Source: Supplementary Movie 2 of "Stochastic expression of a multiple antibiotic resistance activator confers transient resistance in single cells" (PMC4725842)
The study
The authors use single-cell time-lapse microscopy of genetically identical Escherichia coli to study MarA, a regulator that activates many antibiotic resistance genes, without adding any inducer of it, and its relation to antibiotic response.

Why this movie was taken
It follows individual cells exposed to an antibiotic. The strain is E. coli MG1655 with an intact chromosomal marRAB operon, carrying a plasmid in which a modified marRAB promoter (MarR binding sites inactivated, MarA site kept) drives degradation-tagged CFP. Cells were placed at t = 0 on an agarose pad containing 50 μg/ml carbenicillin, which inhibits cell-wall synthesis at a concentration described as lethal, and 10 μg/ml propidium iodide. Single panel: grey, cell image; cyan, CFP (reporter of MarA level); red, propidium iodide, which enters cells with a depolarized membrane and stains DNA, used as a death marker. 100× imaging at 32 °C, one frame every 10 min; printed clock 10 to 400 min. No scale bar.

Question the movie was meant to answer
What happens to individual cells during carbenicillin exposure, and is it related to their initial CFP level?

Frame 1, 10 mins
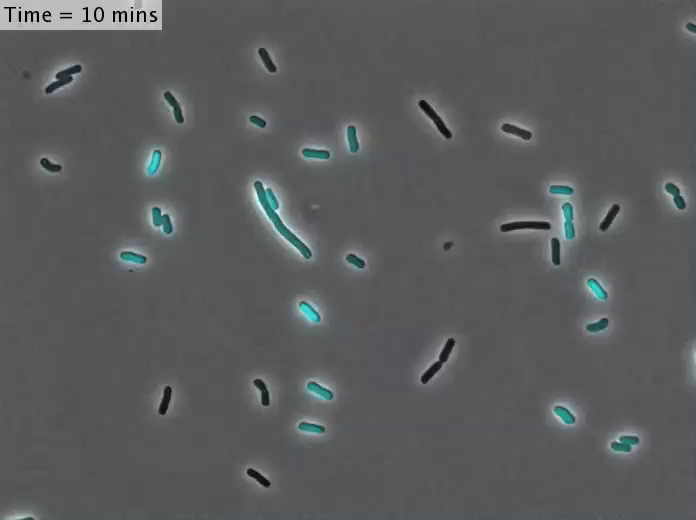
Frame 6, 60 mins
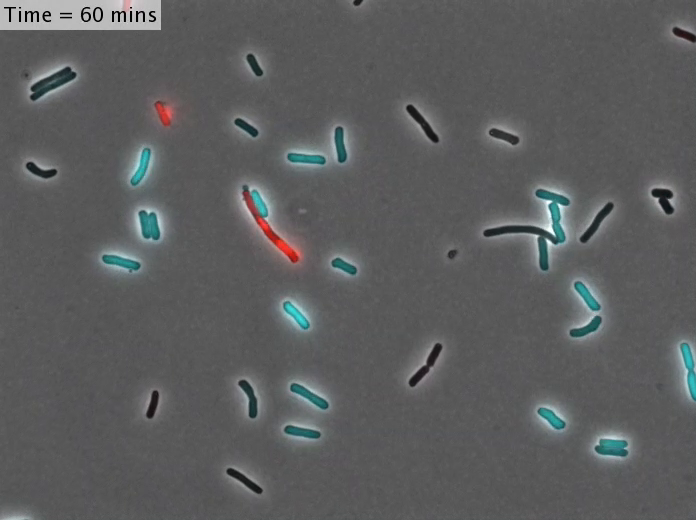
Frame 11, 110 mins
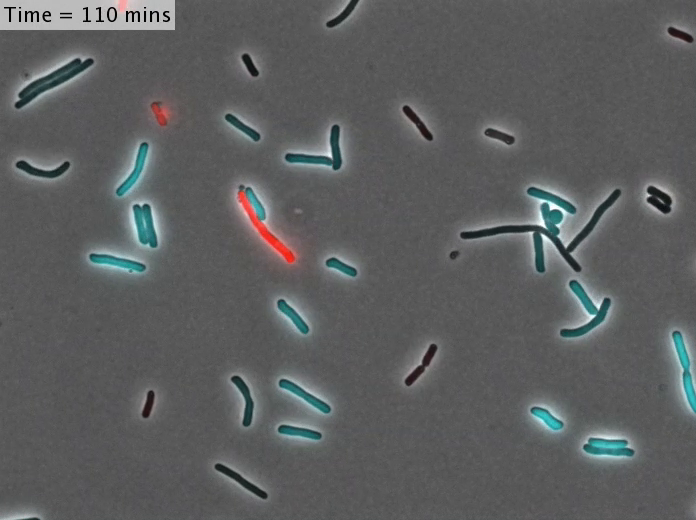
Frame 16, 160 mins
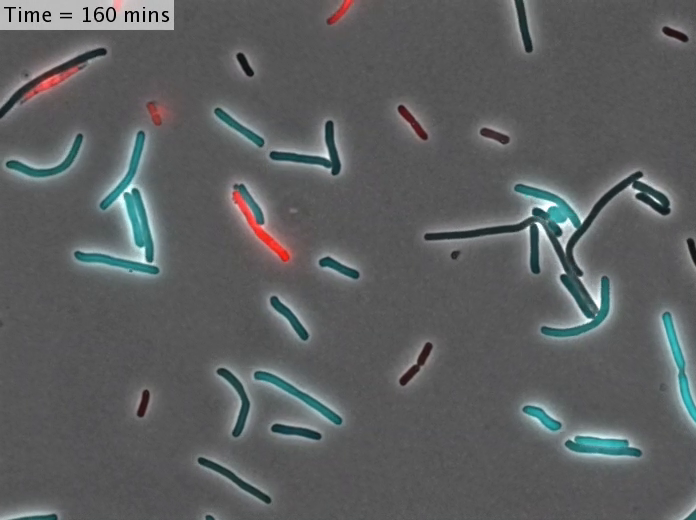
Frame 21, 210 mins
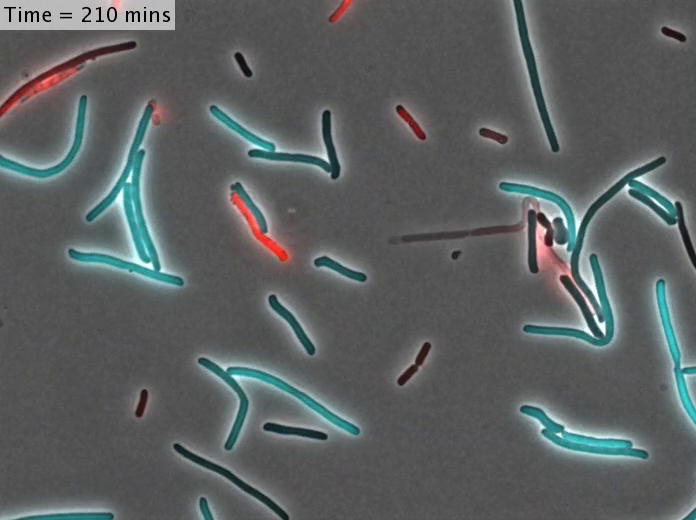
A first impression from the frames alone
Near-total CFP loss within 30 minutes is fatal in one cell and fully reversible in another. Seen: over the same 10-40 min window both the long filament and the far-right pair go from visible CFP to dark. The filament takes up propidium iodide at 60 min. The pair stays dense and unstained and grows little until roughly 110-130 min, then both daughters resume elongation and regain CFP by 210 and brightness by 310. Known: the degradation tag can clear CFP quickly without growth. Inference: the pair passed through a temporary shutdown of growth and MarA reporter expression, or a leak that resealed, and recovered under a lethal drug dose. Transient arrest would protect from a beta-lactam independently of MarA level. The background does not predict recovery from such a state.

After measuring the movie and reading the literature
Reporter goes dark, but recovering cells kept growing
Under carbenicillin one pair of sister bacteria lost nearly all of a short-lived fluorescent reporter and later regained it, but the pair kept enlarging at an ordinary rate while dark, so a protective shutdown of growth is not supported.

The first reader proposed that a pair of sister cells survived carbenicillin by passing through a shutdown of growth and MarA expression, or a leak that resealed, while a filament with the same reporter loss died. The tests that could prove the cause (raw channels, an untagged second colour, a membrane-potential dye, a drug-free copy of the field) do not exist here.

The colour change is there. The pair falls from 33 to 5 display units between 10 and 40 min, both daughters together, stays near background to about 130 min, and is clearly cyan by 200-210 min with no propidium iodide in sampled frames. The filament falls from 53 to 11 and stains at 60 min. The first four frames are strongly compressed; if counting starts at frame 4 the pair's fall is no longer visible. So the two states are believable but the speed is not. The brightness at 310 min is partly that of a bright neighbour that slides alongside.

The growth claim fails. Pair area increases in every frame from 40 to 120 min, at 0.0043-0.0048 per min for three thresholds. It lies in the lower half of growing cells, while six non-growing objects give about zero, so an arrest would have been seen. That is the reader's own refutation criterion. A leak is unlikely but a brief one cannot be excluded at 10-min sampling.

The filament is not a matched case. It did not lengthen over 10-50 min and carried a small body at its tip. Why its CFP went is untested, and one object per fate supports no rule.

How common is a dip? Of 16 growing objects tracked, 2 fell by at least half and later at least doubled: the pair and a cell at (311,427), which dimmed about threefold and returned while elongating. Many tracks end early.

The plain account is an unstable reporter whose synthesis paused, or carry-over from rich medium. Supplementary Fig 2a shows tagged CFP from a MarA-independent promoter halving by about 80 min and recovering, so such a dip requires neither MarA nor, apparently, drug. Against this, that dip is shallower, Fig 4a's P(marA) traces do not fall early, and the pair's fall is faster than a rough interpolation from published tag half-lives.

The paper plots only initial CFP against outcome under drug, shows dark filamenting cells, and presents growth as an alternative to dormancy. The dip itself is unreported but ordinary. Responsive arrest under ampicillin is known elsewhere. Interest is low.

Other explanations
1. Growth arrest/dormancy protects the pair (3%). For: growth is in the lower half. Against: steady growth in the dark period, the reader's own refutation test.
2. Leak that resealed (4%). For: the filament suggests envelope damage occurs in this field. Against: no PI, no phase lightening, no bulge, both daughters fade together, growth continues. PI at 10-min sampling cannot exclude a very brief leak.
3. Codec/display artefact creates most of the pair's early drop (10%). For: frames 1-4 smoothed; other cells' C jumps at frame 4 (6 to 17, 9 to 14); the pair's fall disappears from the count if frames 1-3 are left out. Against: bright neighbours stay cyan in the same frames, the pair is plainly cyan at frame 1 and plainly black at frames 4-12. Does not touch the later recovery or the (311,427) dip.
4. Filament: protein loss through a tip lesion versus synthesis stopping in a dying cell; not separable here.

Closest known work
NEAREST: PMC4725842 (source, opened): same strain and drug, reporter fluctuation, growing and dark filamenting survivors, and a drug-free P(lac)-cfp dip and return; what is left as new is only that the P(marA) reporter is seen to fall and return in 2 tracked growing objects during carbenicillin.
PMC3784492 (opened, passages): simulated stochastic MarA pulses; no drug imaging. PMC3511798 (opened): LAA-tagged LacI half-life ~8 min at 37 C, ~38 min at 25 C; different protein. PMC12074638 (opened, passages): ampicillin persisters that keep growing, or arrest in response; so the proposed arrest is itself a known mode; no MarA reporter. PMC8372035 (opened, passages): beta-lactam bulging and lysis, relevant to the filament; no reporter dip and return in the passages read. PMC12172483 (opened, passages): reporter dynamics around ciprofloxacin; other drug and genes.

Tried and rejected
Arrest (area growth at three thresholds, non-growing cells as controls). Leak and reseal (no PI or phase change). Identity swap before 210 min (frame-by-frame). General bleaching (others hold or gain CFP). Came out against my reading: starting at frame 4 removes the pair from the fallers; the fall is faster than an interpolated tag half-life; Fig 4a shows no early fall. Cell (267,60) loses C 17 to 2 with almost no growth (~1e-3/min) and remained unstained in the views; a third fate that is not explained. Daughter watershed over-split after frame 13 and was discarded there. Movie 1 and 3 cells were too crowded to trace; not run.

